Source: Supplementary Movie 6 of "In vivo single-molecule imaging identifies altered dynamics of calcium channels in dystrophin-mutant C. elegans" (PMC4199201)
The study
The authors image voltage-dependent calcium channels at the surface membrane (sarcolemma) of body-wall muscles in living adult worms, and test what dystrophin and muscle tension do to them.

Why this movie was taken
It compares two genotypes in two muscle states. The channel subunit UNC-36 is fused to a split-GFP that stays dark until an injected complementary peptide (M3) binds it; the peptide reaches only the outside of cells, so activated GFP reports UNC-36 at the cell surface. Shown in grey; 488 nm excitation with an inclined light sheet (HILO). Four labelled panels, each a different recording: top, normal worms; bottom, dys-1(cx18) dystrophin mutants; left, resting muscles (worms held with polystyrene beads, no anaesthetic); right, contracted muscles (worms treated with levamisole, which causes sustained contraction). Acquired at 80 ms per frame, played at video rate; no clock. Scale bars 5 µm.

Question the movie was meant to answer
At the scale of whole muscles, how are the channels distributed at the sarcolemma in normal and dys-1 worms, with muscles resting or contracted?

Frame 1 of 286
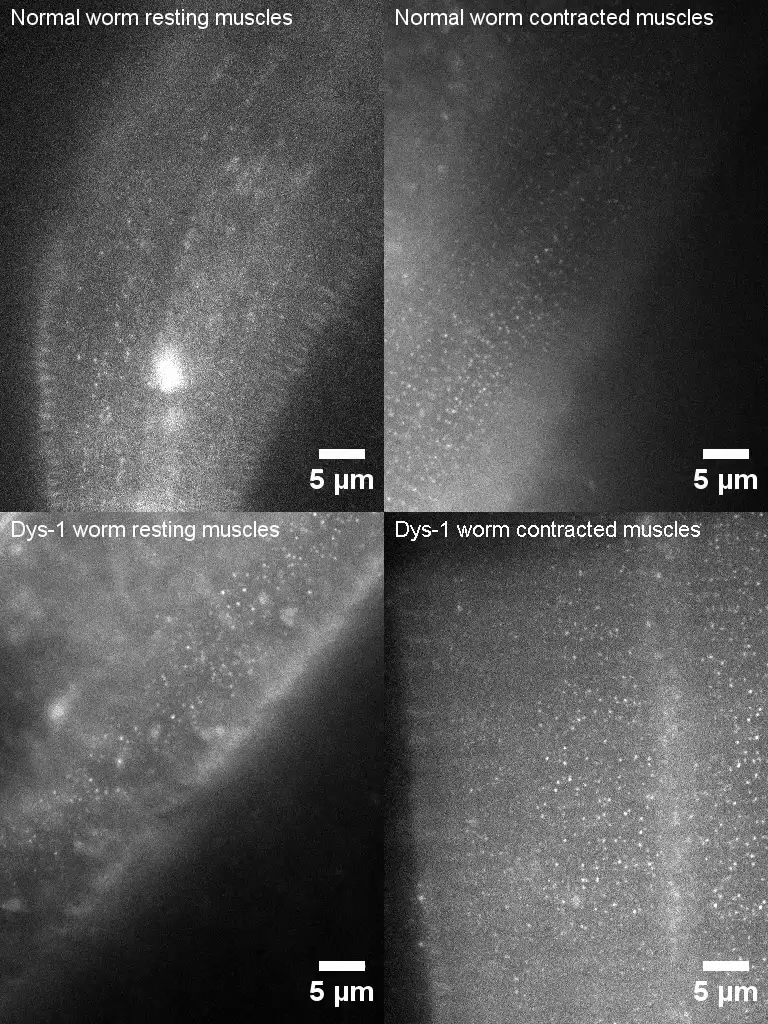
Body-wall muscle in C. elegans lies in strips of flat, obliquely striated cells beneath the hypodermis and cuticle. Motor neuron input depolarizes the sarcolemma and opens voltage-dependent calcium channels, pore subunit EGL-19 with its α2δ partner UNC-36. Calcium entry then triggers contraction, and dense bodies transmit the force to the membrane and cuticle. In other work EGL-19 lies near dense bodies (PMC2928805), which stand in rows with gaps of 1.0–1.5 µm (PMC12703992). Dystrophin (DYS-1) links the cytoskeleton to a membrane protein complex, so it could help hold channels in place or buffer them from tension. Crossing dys-1 loss with levamisole, which opens muscle acetylcholine receptors and sustains contraction, tests both influences.

At the start, surface UNC-36 appears as discrete puncta, probably single channels or small groups, rather than a continuous sheet. In the resting normal worm they are faint and sparse, with loose lines along the body; the large bright body is too big to be a channel. Contracted normal muscle shows a denser field along an oblique band, with many spots aligned in rows along it. Resting dys-1 muscle has scattered spots near the body edge, and contracted dys-1 muscle has bright spots on both sides of a hazy longitudinal stripe, many lined up in lengthwise rows about 1 µm apart along the row. Each panel is a different worm, depth and background, so spot counts are not yet comparable, and one frame cannot show whether channels move.

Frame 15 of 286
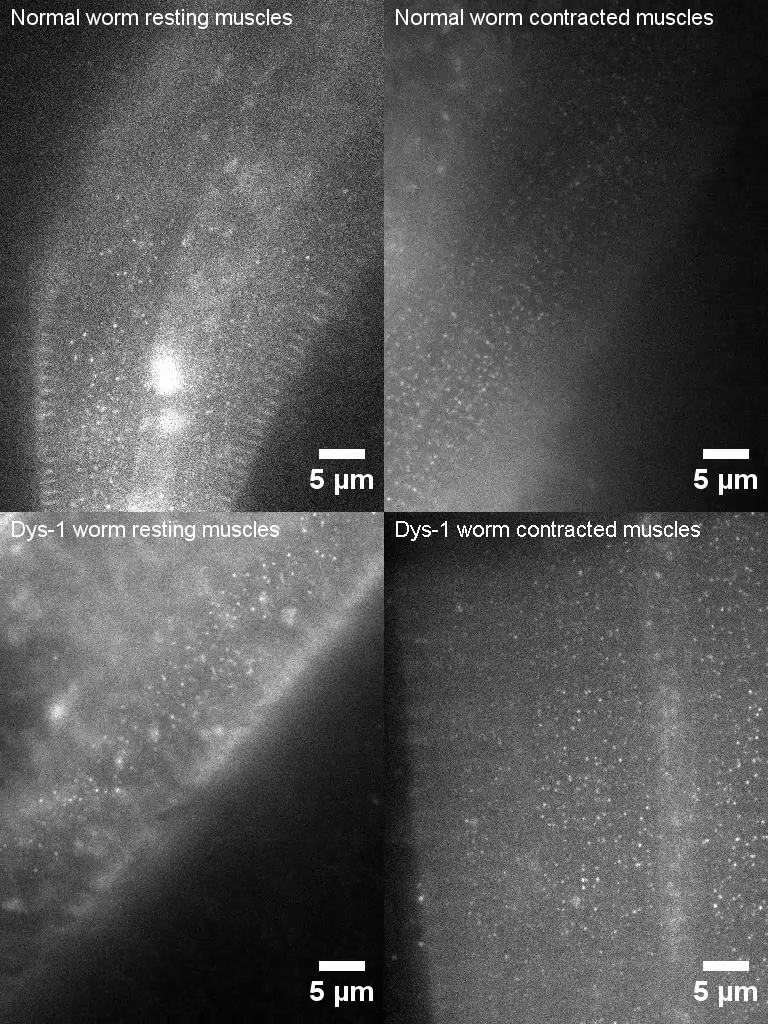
Over about 1.1 s, UNC-36 keeps its arrangement in all four muscles, and most individual spots keep their sites. In contracted dys-1 muscle about four in five of the starting spots are still within 0.25 µm of their first position after a second, where chance would give one in twenty, so losing dystrophin has not scattered them. Contracted normal muscle retains about three quarters and resting dys-1 muscle about 70%. The contracted dys-1 signal falls smoothly, as bleaching predicts. The other panels flicker as if rescaled frame by frame, so the brief dimming of the contracted normal field need not mean anything about its channels.

In the resting normal worm, more puncta become distinct while the cuticle's roughly 1.3 µm-spaced ridges sharpen at both flanks. This unanaesthetised animal probably shifted slightly, bringing muscle membrane into the light sheet; rapid channel insertion is less likely. The earlier "faint and sparse" description therefore partly reflected focus.

In resting dys-1 muscle, several bright puncta fade while larger bodies stay put. Bleaching, blinking, small focus changes or channel mobility could each explain the missing spots; those that remain have moved only tens of nanometres.

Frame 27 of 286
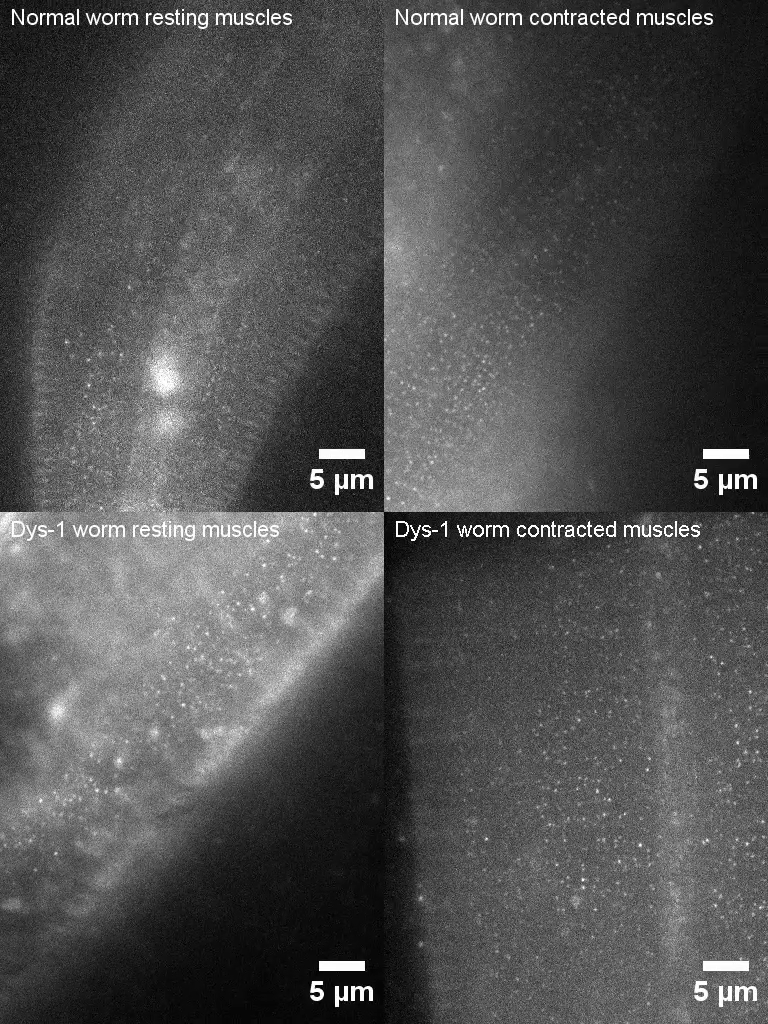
UNC-36 keeps its muscle-scale pattern over this further second, with no visible redistribution in any panel. In contracted dys-1 muscle, many isolated spots and short groups hold their positions while others dim, equally on both sides of the longitudinal stripe. About 70% of the starting spots are still at their sites after 2 s. Stable sites with spots that change independently fit anchored channels whose GFPs blink or bleach, so sustained contraction without dystrophin is not sweeping channels across the membrane on this timescale.

In the resting normal worm, the cuticle ridges soften and then puncta, large bright body and background dim together near the end. Their noise dims with them for just a frame or so, as a change of display scale would do, so this says nothing about channel removal; the puncta beside the bright body remain in the same region.

Contracted normal puncta also stay put, and that panel's slight brightening carries no biological meaning for the same reason. Resting dys-1 puncta remain in a band near the body edge, although some of the spots lost in the first second have not come back, which fits bleaching. Individual mobility of the dimmer spots is still unresolved.

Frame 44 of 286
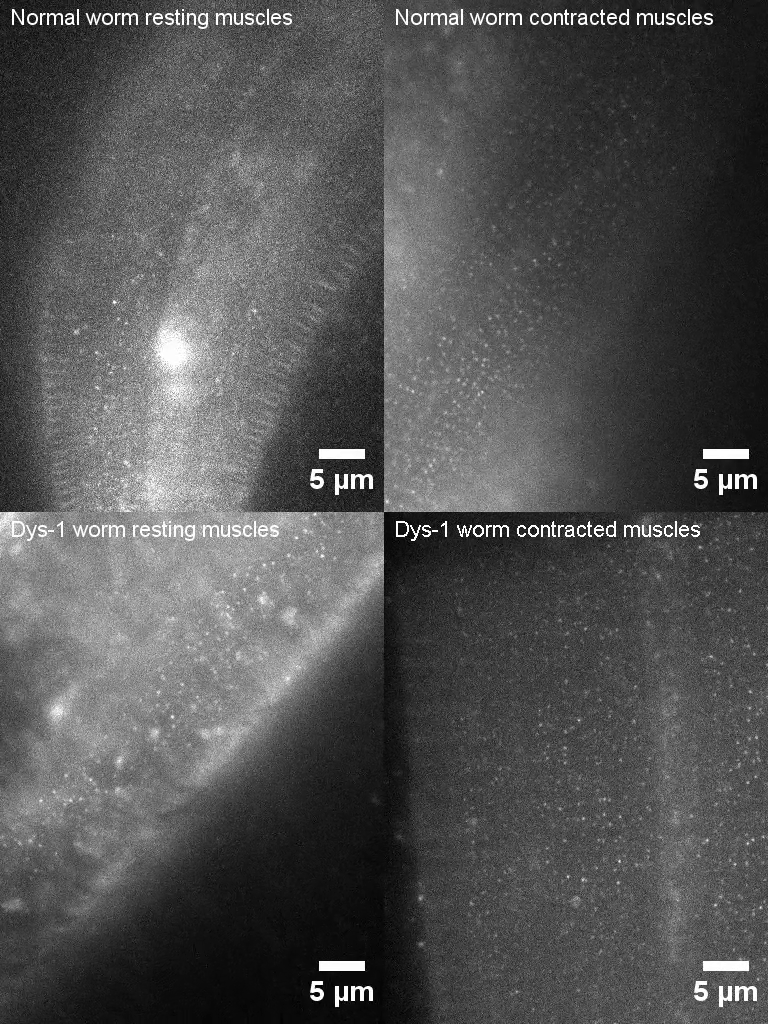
The unanaesthetised normal worm starts to bend in about the last 0.6 s. Its lower body swings roughly 1.4 µm toward the ridged flank, and UNC-36 puncta beside the large bright body move about 1 µm sideways and just under 1 µm along the body. The bright body moves much farther along the axis, by nearly 3 µm. The body therefore probably lies in a deeper tissue sliding past the muscle, and the puncta's shared motion looks like carriage by the whole membrane rather than channels diffusing individually.

The levamisole-contracted normal muscle also starts to move. In the last half second its whole spot field creeps about 0.4 µm lengthwise along the oblique band, with all parts moving together. The channels are being carried with the body, which is shifting slightly under sustained contraction, rather than redistributing.

Both dys-1 muscles keep their UNC-36 layout over fixed landmarks. In contracted dys-1 muscle, several spots hold position beside an unmoved stripe while some of the brightest fade. In resting dys-1 muscle, large bodies stay fixed while the puncta band thins somewhat. Gross movement is an unlikely cause there, leaving GFP bleaching or blinking, subtle defocus, or channel mobility.

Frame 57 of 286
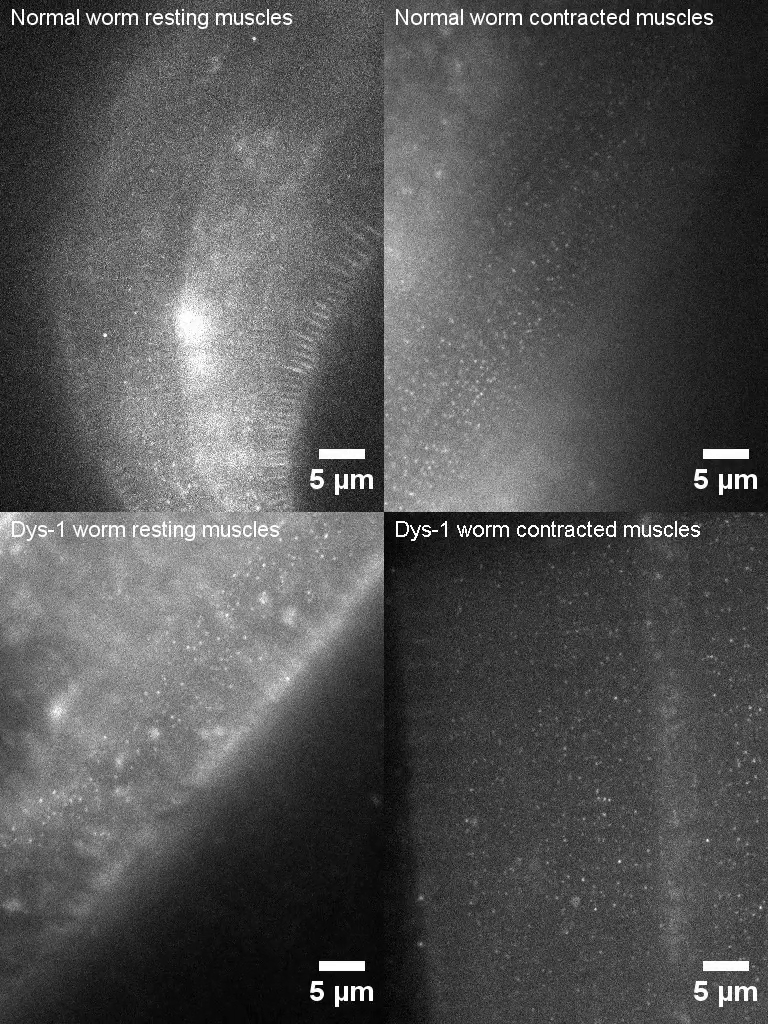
The unanaesthetised normal worm bends over this second, so its "resting" muscles are not wholly quiet. The body below the large bright structure swings about 3–5 µm toward the ridged flank, while the part above moves much less. That flank becomes more concave and its cuticle ridges crowd from about 1.3 to 0.9 µm apart, so the cuticle there has shortened by nearly a third on the inside of the bend. Probably a modest imbalance in muscle activity drives this, though pressure from the beads could contribute. The bright structure advances another 3.5 µm along the body, while UNC-36 puncta beside it advance only about 0.5 µm, so deeper tissue keeps sliding past muscle as the body bends.

Most of those puncta fade as the opposite flank's ridges blur, pointing to membrane leaving the light sheet rather than channel loss; one bright, isolated spot late on cannot be called an insertion.

Contracted normal muscle creeps a further 0.3 µm or so along its band, its spot field moving as one. The dys-1 muscles stay in place. In contracted dys-1 muscle about half the starting spots are still at their sites, and the rest dim without spreading, again fitting held channels with bleaching or blinking GFP.

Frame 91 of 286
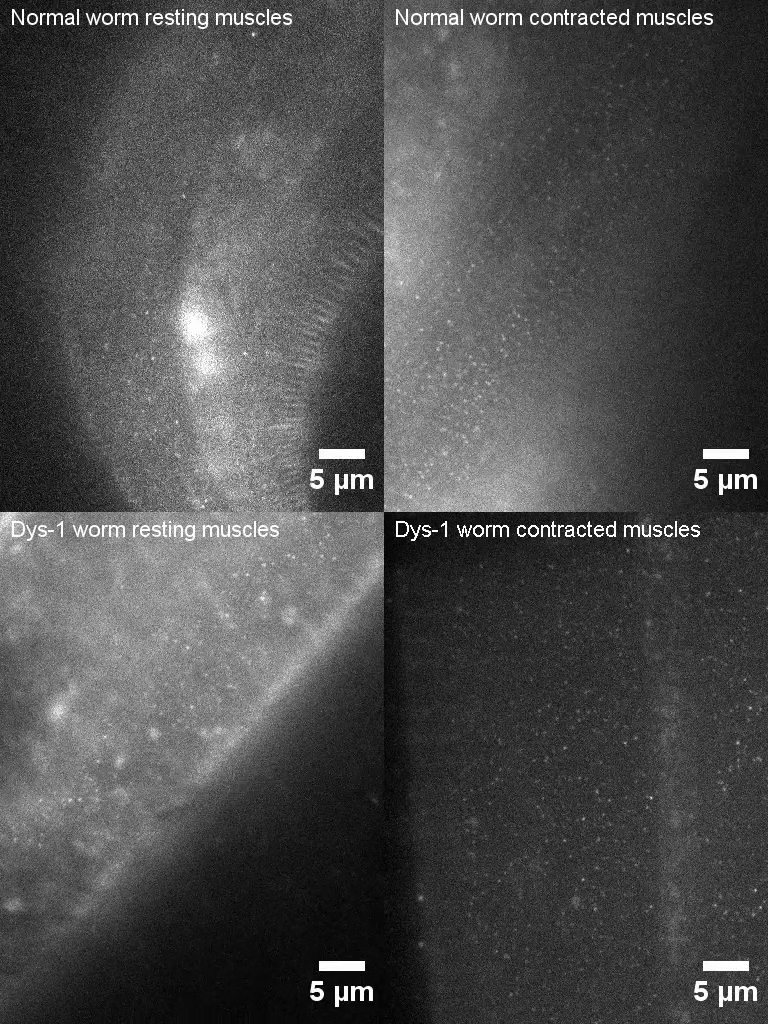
The resting normal worm settles into its bend over about 2.7 s. The lower part of its body swings roughly another micrometre toward the ridged flank, mostly in the first second, then nearly stops, while the upper part stays put. The cuticle ridges on that flank stay crowded at 0.9–1.0 µm, so the shortening is held. A slow approach to a held posture fits muscle tone balanced by the stiffness of cuticle and beads, although passive settling would look similar. The large bright structure resolves into two lobes, so it is probably clustered deeper material, possibly autofluorescent granules. Faint UNC-36 puncta are again visible toward the convex flank, supporting focus over channel loss; the isolated bright spot seen earlier there has gone.

Contracted normal muscle keeps its oblique field of puncta, which creeps another 0.3 µm along the band at a slowing rate without changing its pattern. In resting dys-1 muscle the puncta thin further while the larger bodies remain fixed, and in contracted dys-1 muscle the haze dims but lengthwise rows of spots persist beside the stripe. Gradual dimming without spreading favours GFP bleaching over channel dispersal, though slow individual movement is not excluded.

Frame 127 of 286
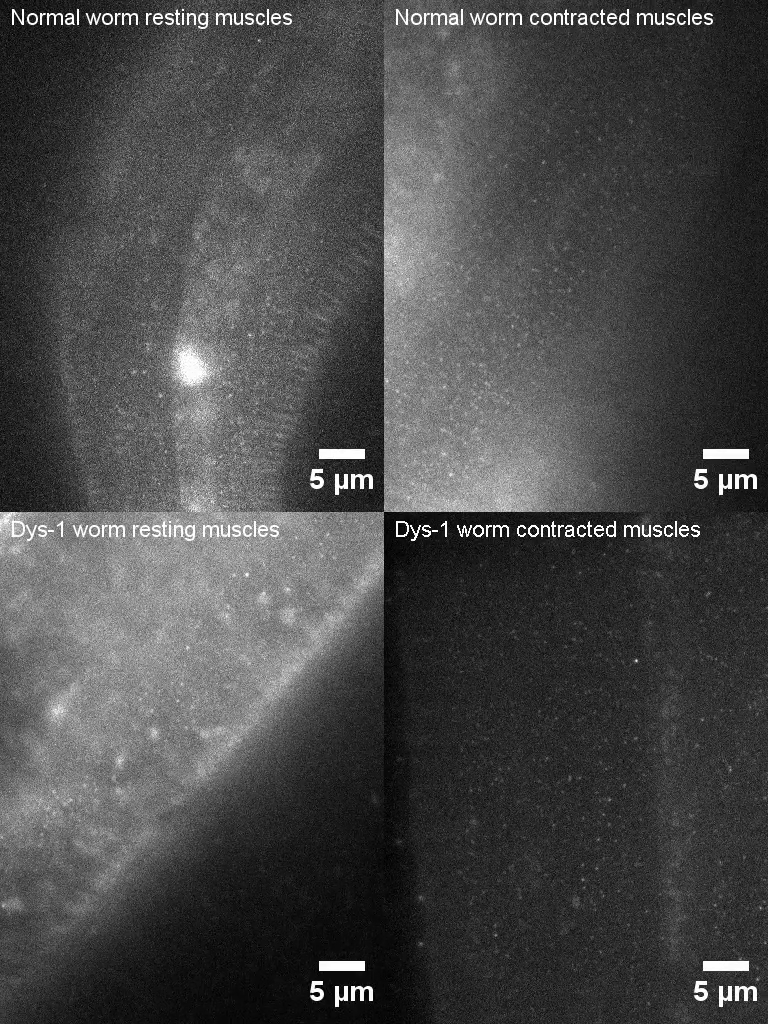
The resting normal worm holds its bend for about 1.5 s, then begins to straighten over the last 1.3 s. The lower body swings some 1–2 µm away from the ridged flank, which becomes less concave as its cuticle ridges blur. The bright internal structure slides about 4.5 µm along the body axis, while the hazy tissue above it and the muscle puncta beside it move only about 1 µm that way. A delayed, quickening movement fits a change in the balance of muscle activity between the two sides better than passive settling; elastic recoil as tone falls could also contribute. The posture I called settled was therefore only a pause. The structure's second lobe fades as it moves, so it probably leaves the light sheet. Faint UNC-36 puncta remain around it.

The contracted normal field has almost stopped creeping. In contracted dys-1 muscle, most spots dim further on both sides of the unmoved stripe without spreading. One spot there brightens sharply near the start of this interval and stays at the same site for more than 2.5 s, fluctuating but not drifting. That fits a confined channel whose GFP switches on, so fewer visible spots need not mean fewer channels.

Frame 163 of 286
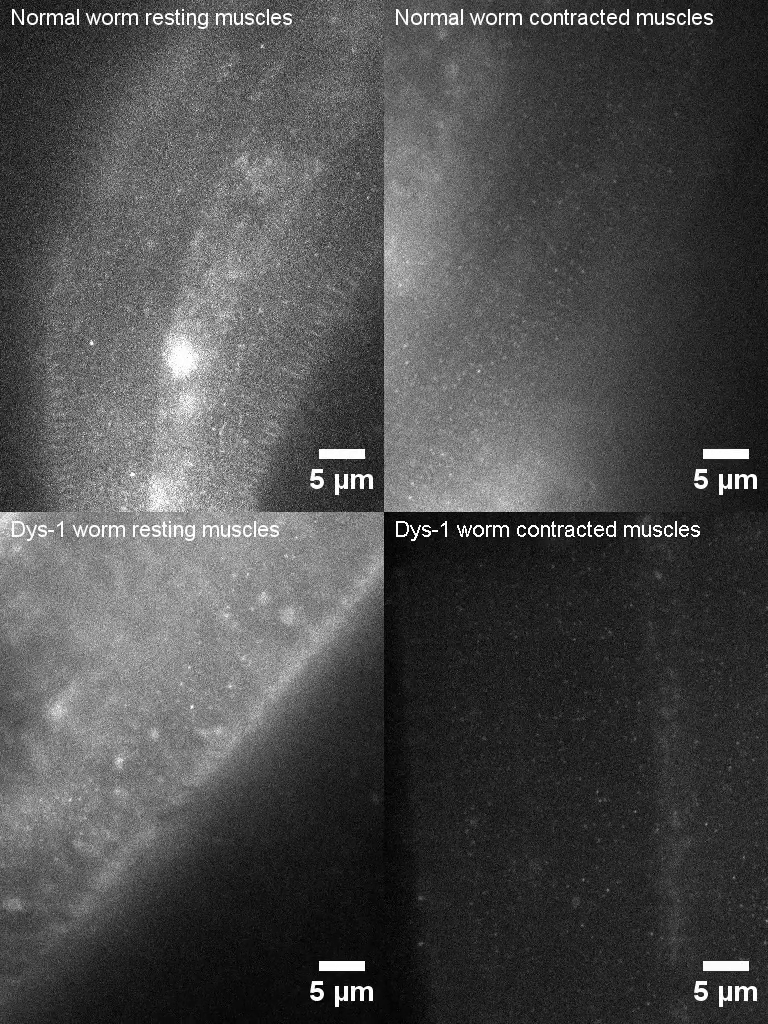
The resting normal worm continues to straighten over about 2.9 s. Its lower body swings a further 2–2.5 µm away from the ridged flank, slowing midway, while the upper part barely moves. The crowded ridges on that flank spread back to about 1.2 µm apart, so the shortened side relaxes. The opposite flank's cuticle ridges become visible again, and the bright structure's second lobe returns, which supports loss of focus for its earlier fading. The structure drifts about 1.3 µm back along the body, then stops. This slow motion could reflect muscle tone shifting between the two sides, or elastic recoil against the beads.

UNC-36 puncta beside the bright structure sharpen, then weaken as the body moves. One isolated spot toward the opposite flank switches on within a single frame, goes dark for one frame and returns at the same site, then shifts about 0.7 µm with the tissue. Such abrupt steps fit a blinking GFP on a held channel rather than refocusing.

In contracted normal muscle many puncta fade relative to the surrounding haze, favouring bleaching of the tagged channels over defocus. Both dys-1 muscles keep their landmarks fixed; in contracted dys-1 muscle the bright isolated spot goes out at its site early on, and others dim without visible clustering or drift.

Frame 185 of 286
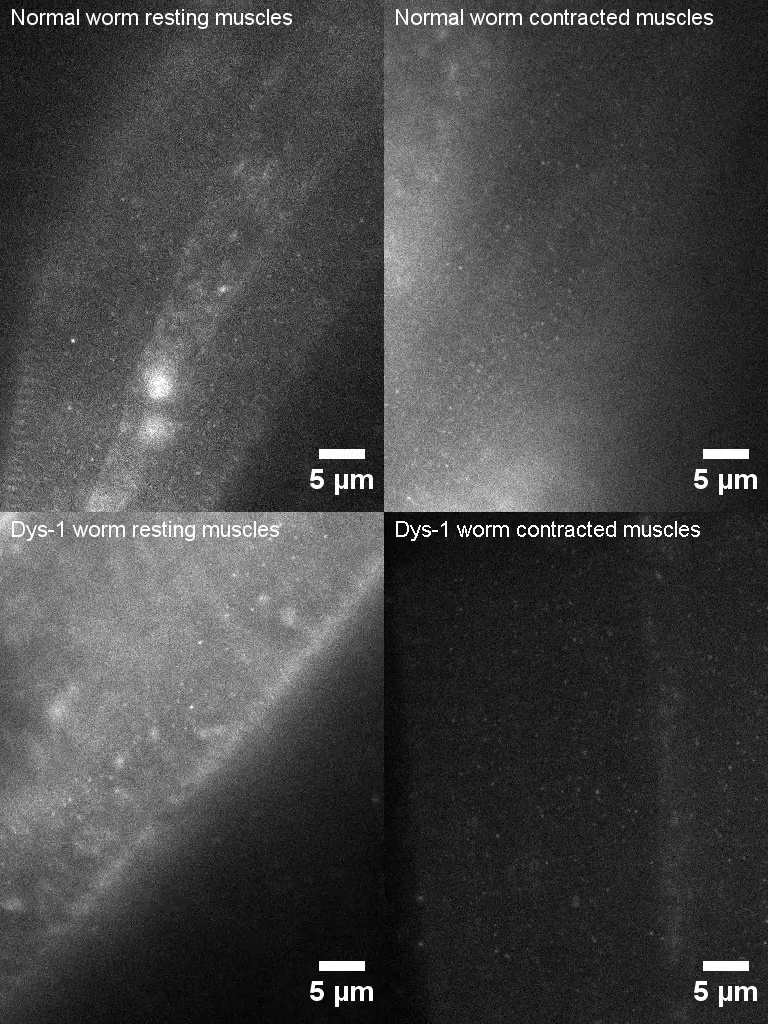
The resting normal worm nearly finishes straightening over about 1.8 s. Its lower body swings several micrometres farther from the previously ridged flank while the upper part stays put, and the sideways motion slows in the last half second. The opposite cuticle's ridges sharpen, so that flank is probably shortening or moving into focus.

The isolated UNC-36 spot toward this flank stays visible and moves about 2 µm sideways, slowing with the body but hardly shifting along it. A held channel carried by its membrane fits this better than free diffusion. The two-lobed bright structure moves sideways by a similar amount but also slides about 3 µm along the body. That difference again favours deeper tissue slipping past the muscle, my earlier reading, over bending alone. Scattered puncta around the spot come and go, as expected when membrane crosses the light sheet or GFP blinks.

The other three muscles keep their layouts. In contracted dys-1 muscle, surviving spots hold their sites as the signal weakens further.

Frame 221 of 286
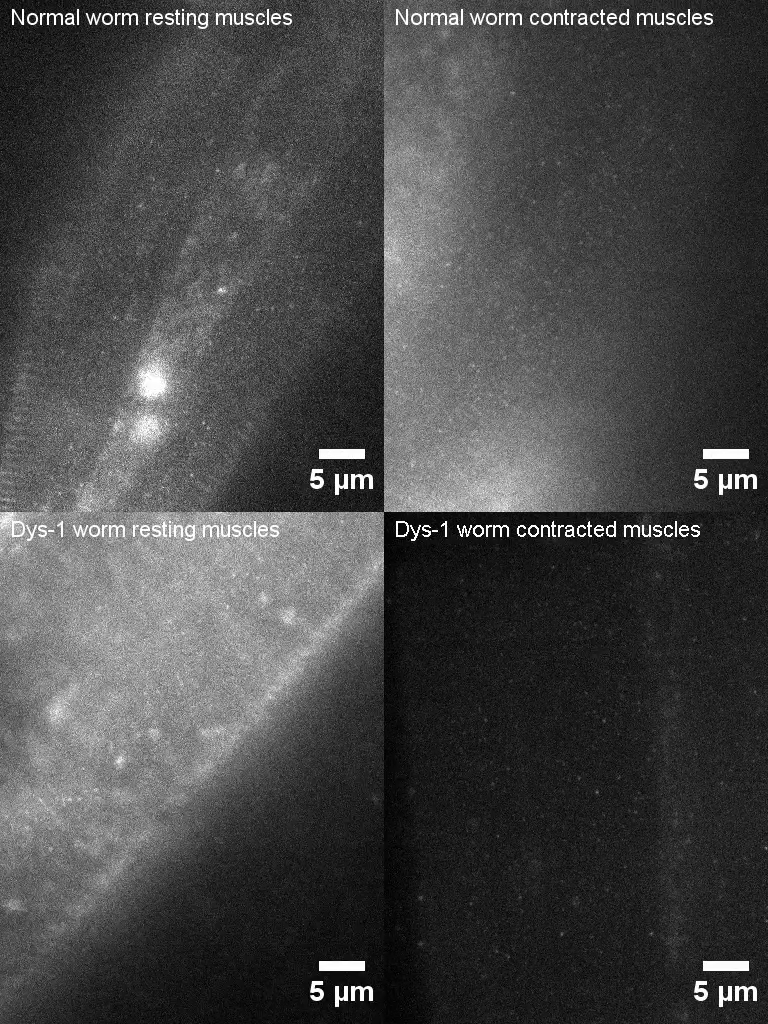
The resting normal worm comes almost to rest over about 2.9 s. The two-lobed structure slides a final micrometre or less sideways, mostly in the first second, while the upper body stays put. With cuticle ridges visible on both flanks, the worm is probably held by balanced muscle tone and the beads' resistance.

That quiet period makes one UNC-36 spot informative. The isolated spot near the flank holds its site for most of the interval, shifting only about 0.3 µm. It goes dark for two frames early on, returns at full brightness at the same place, then vanishes again within a frame or so near the end while neighbouring structures stay sharp. Such on-off steps without drift suggest one or a few GFPs blinking on a confined channel, rather than membrane leaving focus. The final disappearance could be another dark period or bleaching; channel removal is less likely.

Contracted normal muscle keeps its puncta field. In resting dys-1 muscle, two of the sharpest spots disappear while larger bodies remain. In contracted dys-1 muscle, survivors stay at the same sites as signal weakens, so dispersal is still not evident.

